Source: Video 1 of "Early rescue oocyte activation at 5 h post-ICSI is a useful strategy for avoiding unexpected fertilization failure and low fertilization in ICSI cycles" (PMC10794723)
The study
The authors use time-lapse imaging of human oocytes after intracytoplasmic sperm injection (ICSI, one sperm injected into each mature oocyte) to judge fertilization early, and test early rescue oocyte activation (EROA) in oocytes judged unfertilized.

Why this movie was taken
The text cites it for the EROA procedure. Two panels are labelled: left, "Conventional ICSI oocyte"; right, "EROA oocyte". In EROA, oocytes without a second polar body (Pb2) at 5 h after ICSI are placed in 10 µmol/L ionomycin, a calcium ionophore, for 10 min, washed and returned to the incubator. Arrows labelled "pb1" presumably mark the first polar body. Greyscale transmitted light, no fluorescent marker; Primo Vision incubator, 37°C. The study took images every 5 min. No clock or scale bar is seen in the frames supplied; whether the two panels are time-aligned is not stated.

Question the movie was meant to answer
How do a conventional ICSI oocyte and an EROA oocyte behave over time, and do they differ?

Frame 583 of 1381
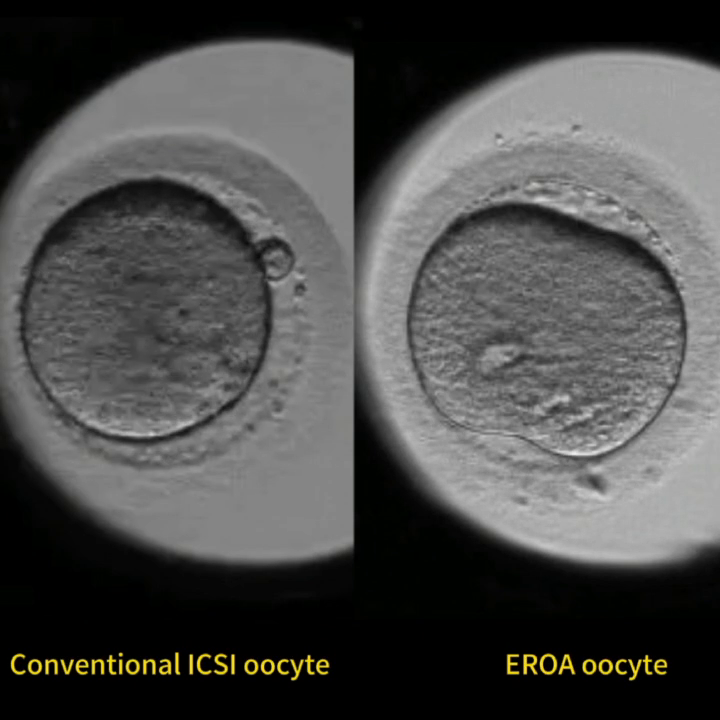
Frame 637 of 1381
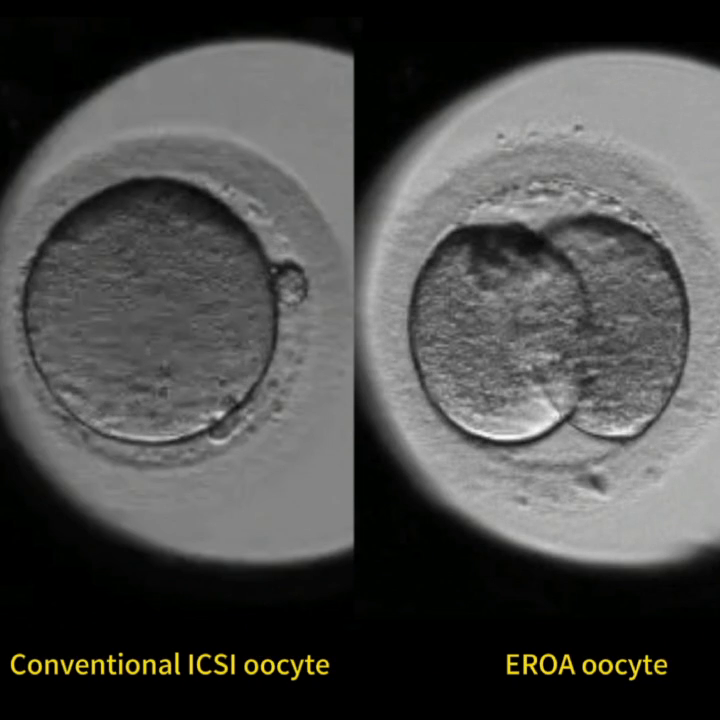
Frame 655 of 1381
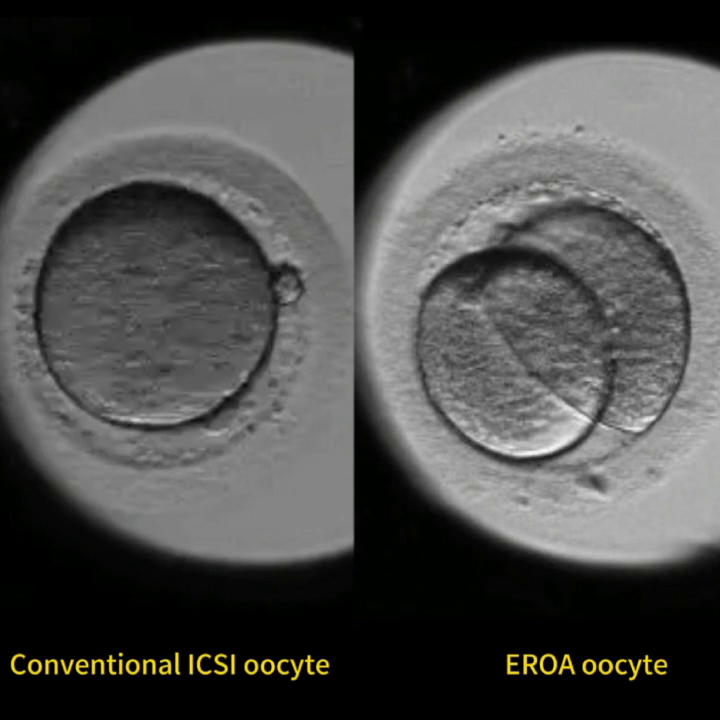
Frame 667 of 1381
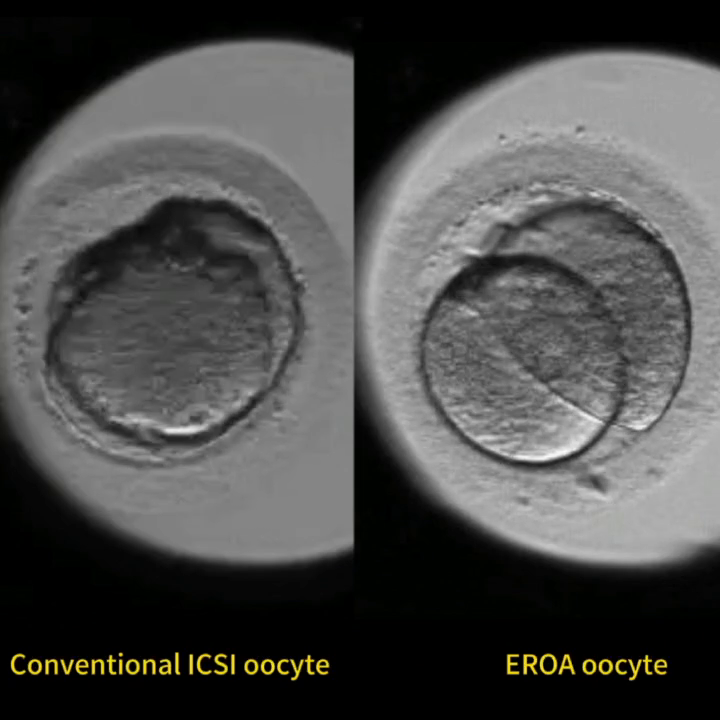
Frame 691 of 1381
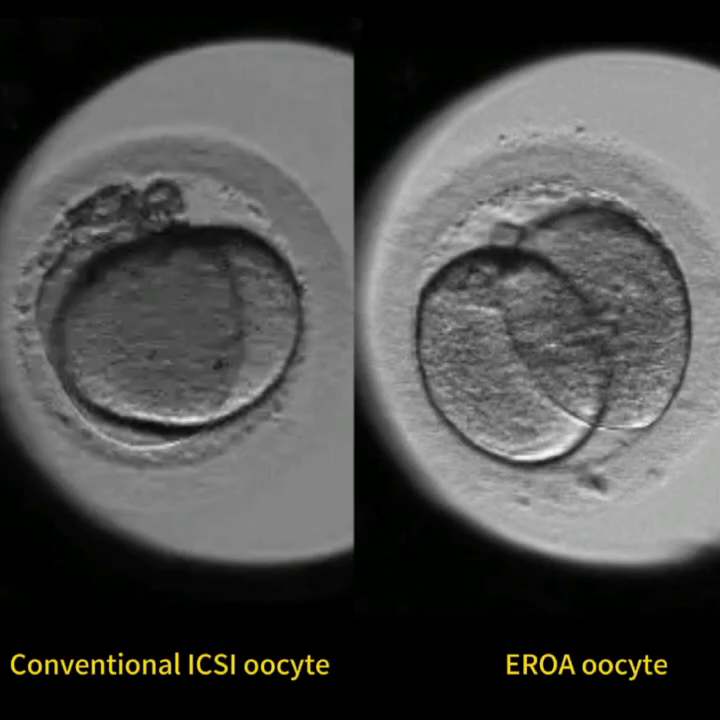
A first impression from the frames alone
The EROA embryo's lead grows with each cycle, so its cycles look shorter and not merely offset. Seen, with coarse sampling: first cleavage is near 583 (EROA) and 658 (conventional); second-round furrows are near 765-787 and 905; third-round divisions are near 976 and 1195-1220. The lead therefore grows from about 75 to 120-140 to 220 or more frames. Pronuclear loss to first cleavage is nearly equal (about 40-50 frames in each), so one different playback rate for a whole panel fits poorly. Inference: interphases may be shorter in the EROA embryo, or the conventional one may be slowed by its fragmentation or by a checkpoint. Haploid or otherwise altered DNA content is another possibility. One embryo per condition cannot separate these.

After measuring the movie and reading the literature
One rescued embryo gains on one fragmenting embryo
In a video of two human embryos (one per treatment), the chemically rescued one pulls ahead in both cell cycles that can be timed, but the gap is within ordinary embryo-to-embryo variation and cannot be credited to the rescue treatment.

What could not be tested comes first. There is one embryo per treatment, no timestamps, no ploidy, and no second movie with cleavages. Nothing here can assign the difference to treatment.

What is seen is real. The EROA embryo's pronucleus fades at about 543 and the conventional embryo's at about 613. First cleavages come at about 584 and 657, the next furrows at 765 and 893, and the first third-round divisions at 972 and 1193. The lead is about 70, 72, 129 and 220 frames. It grows in two of two interphases, which last 1.32 and 1.45 times longer in the conventional embryo, and not between fading and cleavage or three and four cells.

Could playback cause it? Before frame 190 both panels refresh in step; later each has a single repeat, at 1066 and 1069, and no stretches. After 226 the true refresh is unresolved because only every third frame was available. One uniform stretch would need a fading-to-cleavage ratio near 1.39; the reading is 1.04, range 0.72-1.44. Fading is faint on the left, and a texture measure missed the visible fading on the right. A playback difference is unlikely, not excluded.

Which embryo is unusual? The section labelled before 5 h holds about 32 images, which span 5.3 h at ten minutes each. At three frames per image, later playback is 18 frames per hour. The left dish's jump then falls at about 68 h, a usual day-3 check. On this inferred clock the EROA cycles last 10.0 and 11.5 h, the conventional ones 13.2 and 16.8 h. Published means are 10.4±4.5 and 14.4±5.4 h; euploid medians are 11.2 and 11.7 h. Against this clock, the paper twice states 5-min images, and at 20-22 frames per hour the conventional embryo would be average and the EROA embryo quick. At every clock tried, 16-22, both stay within one SD. Ordinary variation therefore suffices; that the conventional embryo is the slow one is only the likelier reading.

It sheds fragments at first cleavage, and aneuploidy can lengthen the third cycle, though another cohort saw no such difference by embryo quality. The cause is untested. So is EROA ploidy, with one clear pronucleus and a vacuole-like body.

The nearest paper opened, a 78-patient sibling study, found no change in cleavage times after ionophore, though it cites smaller ionomycin series with faster t3 or t5. The source paper's text and three figures give no cleavage timings, and day-3 quality does not differ between groups. The useful message is a caution: this side-by-side video should not be read as EROA speeding development.

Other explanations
1. EROA shortens interphases (about 8%). For: both intervals are shorter relative to the one control; some smaller ionomycin series cited in a check saw faster t3 or t5; faster clocks make this embryo quick. Against: in a 78-patient sibling study (294 activated vs 257 untreated 2PN zygotes) cleavage times did not differ (blastocyst-forming embryos: t3 37.7 vs 38.0, t5 50.9 vs 51.4 h). Untested here: no cohort.

2. Conventional embryo slowed by fragmentation, aneuploidy or a checkpoint (a sub-case of the favoured reading; cause untested). For: fragments at first cleavage; longer t3-t5 in aneuploid blastocysts, 13.3 vs 11.7 h. Against: no karyotype, one embryo; another cohort found no t3-t5 difference between good and poor embryos (14.4 vs 14.0 h).

3. Panels played at different or changing rates (about 15%). For: no timestamps; refresh after 226 unresolved; the fading-t2 ratio reaches 1.44 at the extreme of reading error, and this interval varies biologically. Against: same refresh before 190, near-simultaneous repeats at 1066/1069; reading error alone reconciles one uniform stretch in 0.1% of draws (ignoring biology); with a 1.3-1.45-fold slower left the jump would fall near 48-54 h.

4. Haploid or otherwise altered DNA content in the EROA embryo (low, overlaps the others). For: only one nucleolated pronucleus is clear; a second round body sits near the cortex at about 421-451. Against: the bright body that outlives fading looks like a vacuole; single focal plane; untested.

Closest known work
Nearest: PMC8666403 (opened), sibling-oocyte time-lapse after ionophore. Same: cleavage intervals with and without ionophore. Differs: calcimycin within 10 min of ICSI, not ionomycin rescue at 5 h. Found earlier pronuclei and a more synchronous third cycle, no change in t2-t8. What is left as new: only that no paper found in 7 searches gives cleavage intervals after a 5-h rescue; one embryo does not fill that gap.
PMC12383768 (opened): review, timing largely unchanged, sometimes faster t3.
PMC4074839 (opened): normal ranges that hold both embryos.
PMC12477988 (opened): longer t3-t5 in aneuploid blastocysts.
Not opened: PMC9307337, PMC7672117, PMC13731786, PMC8320372.

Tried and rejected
Registering panels for shared incubator jitter: static panel edges gave zero shift, uninformative. Background brightness correlation between panels (0.49-0.55): dips recur about every 120 frames in both, so an encoding effect, not a clock. Automated texture for pronuclear fading: works weakly on the left and fails on the clear right-hand case, so fading frames rest on reading by eye. A 5-min clock at 3 frames per image: first cleavage near 15 h, rejected. Refresh below 3 frames: cannot be measured. Video_2: no cleavages.

